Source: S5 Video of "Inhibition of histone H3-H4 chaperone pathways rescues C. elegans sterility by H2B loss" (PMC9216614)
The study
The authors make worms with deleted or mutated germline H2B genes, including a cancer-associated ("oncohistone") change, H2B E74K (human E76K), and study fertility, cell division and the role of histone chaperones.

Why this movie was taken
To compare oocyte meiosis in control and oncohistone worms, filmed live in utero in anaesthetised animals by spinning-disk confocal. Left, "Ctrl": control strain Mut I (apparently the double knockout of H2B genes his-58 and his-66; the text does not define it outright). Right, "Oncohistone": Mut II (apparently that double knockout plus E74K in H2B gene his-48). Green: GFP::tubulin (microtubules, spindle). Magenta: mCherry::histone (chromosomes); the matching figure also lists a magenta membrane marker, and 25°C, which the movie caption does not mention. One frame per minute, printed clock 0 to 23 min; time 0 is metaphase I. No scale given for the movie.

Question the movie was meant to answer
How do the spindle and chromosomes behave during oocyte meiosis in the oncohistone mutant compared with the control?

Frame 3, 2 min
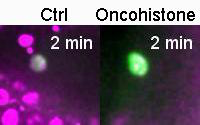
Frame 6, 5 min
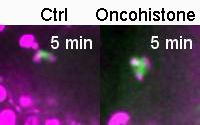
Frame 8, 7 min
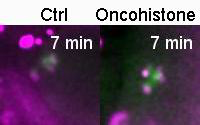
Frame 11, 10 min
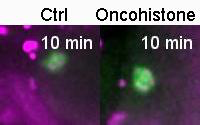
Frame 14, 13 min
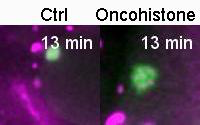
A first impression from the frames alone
Separated chromatin clumps collapse back into one second spindle. Frames show three clumps at 7 min, a curved histone and tubulin band with a few small histone specks beside it at 8 min, and one rounded spindle by 9 to 10 min. The earlier measurement put about 80% of the metaphase I histone signal in the new spindle, against a little under half in the control. Inference: chromosomes already moved apart were regained, perhaps because the polar body furrow failed or regressed, or because the three sets were never on opposite sides of a furrow. This could produce a near-unreduced egg by a late rescue step rather than failed separation. The fast loss of compact clumps could partly be a focus change.

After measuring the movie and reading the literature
Mutant egg may retake chromosomes it moved apart
In one filmed egg of a worm with a cancer-type histone mutation, chromosomes split into three clumps at the first division and about four fifths of the histone signal was soon seen in one new spindle, which may mean that the egg kept chromosomes it should have discarded, although single-plane imaging cannot prove it.

In a worm egg, the first meiotic division should throw half of the chromosomes into a polar body, and the rest build a second spindle. The first reader thought this oncohistone egg moved its chromosomes apart and then took them back. The sequence is real but was seen in one egg only (1 of 1), and the deciding tests, a membrane marker, a z-stack and a chromosome count, cannot be run on this file.

What is seen: at 6 min three clumps with nearly equal histone signal sit round a Y-shaped tubulin midzone; from 10 min there is one round spindle and one small detached speck. The 8 min frame, which looks like dispersal, is mostly a focus change, since the signal returns a minute later.

For retention: spindle plus speck add up to about what was there at metaphase I, the speck has only half of one clump's signal, and the other two clumps have no visible counterpart outside. The second spindle holds 0.81 of the metaphase I signal (median), against 0.67 in the control and 0.53 in the suppressed strain, and 30 of 30 frame pairs are above 0.7, against 8 of 25 and 6 of 30. It also has more histone peaks than the control's (6 to 8 against 3 to 5).

Against it: in S3, with a seemingly ordinary meiosis, the faint histone signal does not fall either. Matching compact spindles narrows the gap to 0.88 against 0.76. Polar bodies look too dim in every strain, 24 to 30% in the control. Spindle area does not separate the two stages. Comparison movies vary twofold within meiosis I. Methods mention no z-stack.

I therefore put incomplete expulsion at about 50%, and ordinary reduction seen through sampling at about 38%. Whether a furrow closed and reopened, and whether E74K is the cause, is untested.

The paper reports meiosis I as completed. Fig 5E seems to use this egg, skips 5 to 12 min and marks the speck PB1; Fig 5F draws a two-sided anaphase I. The extra maternal nuclei of S8E might partly begin in meiosis I (inference).

The event is a known kind: anaphase I chromosomes merged into the metaphase II spindle in 5/16 RAN-3-depleted oocytes and 1/10 controls, and furrows regress in mei-1 oocytes. I found no report for H2B E74K in one search. What remains new is one possible case, worth z-stacks of more Mut II eggs.

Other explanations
(1) Normal reduction seen through focus and sampling, about 38%. For: S3 shows no fall in a seemingly ordinary meiosis; control and S6 meiosis I signals vary about twofold; every polar body looks dim; 8 min dip; the authors label PB1 and call meiosis I complete. Against: this egg's meiosis I signal is steady (CV 0.05 against 0.25 and 0.28), the second spindle stays high in 6 of 6 frames, and two of three clumps have no visible body outside. (2) Chromosomes kept, but never on two sides of a furrow, so not 'taken back': about half of the 50% above; the data cannot divide it. (3) Three clumps as a tilted view of a two-sided anaphase with one set split: compatible with either reading, and possible since no stack exists. (4) Other (movement between planes that mixes clump identities, local bleaching or display effects), about 12%. Clipping and repeated frames are excluded.

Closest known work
PMC11222656 (opened), nearest: in RAN-3-depleted C. elegans oocytes, chromosomes that moved toward the cortex at anaphase I merged into the metaphase II spindle in 5/16 movies, inferred from more than six chromosomes or seen directly. Also in 1/10 no-auxin controls, so the authors raise an imaging or background effect. Same: the event. Different: cause; here a speck still leaves and anaphase I has three lobes. PMC7571700 (opened): mei-1 oocytes in which furrows pinched, regressed and released chromosomes into the cytoplasm (3/11). PMC10775986 (opened): bent anaphase spindles with failed or double polar bodies. PMC7949156 (search result only): H2B E76K in breast cancer cells. What is left as new: only the possible occurrence in the H2B E74K strain, with partial extrusion, in one egg.

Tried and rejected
Polar-body share as proof (low in every strain). The 8 min specks as dispersal (mostly focus). Larger second spindle as support (areas overlap). Exact chromosome counts in the movie (too coarse). Wild type in S2 as calibration (histone too faint). S3 as a clean reference (faint, background SD close to the signal, and its result is against the reading). Tracing each clump through 8 min: the outside body stays within about 2 px while the spindle moves about 12 px, so identities are not secure.

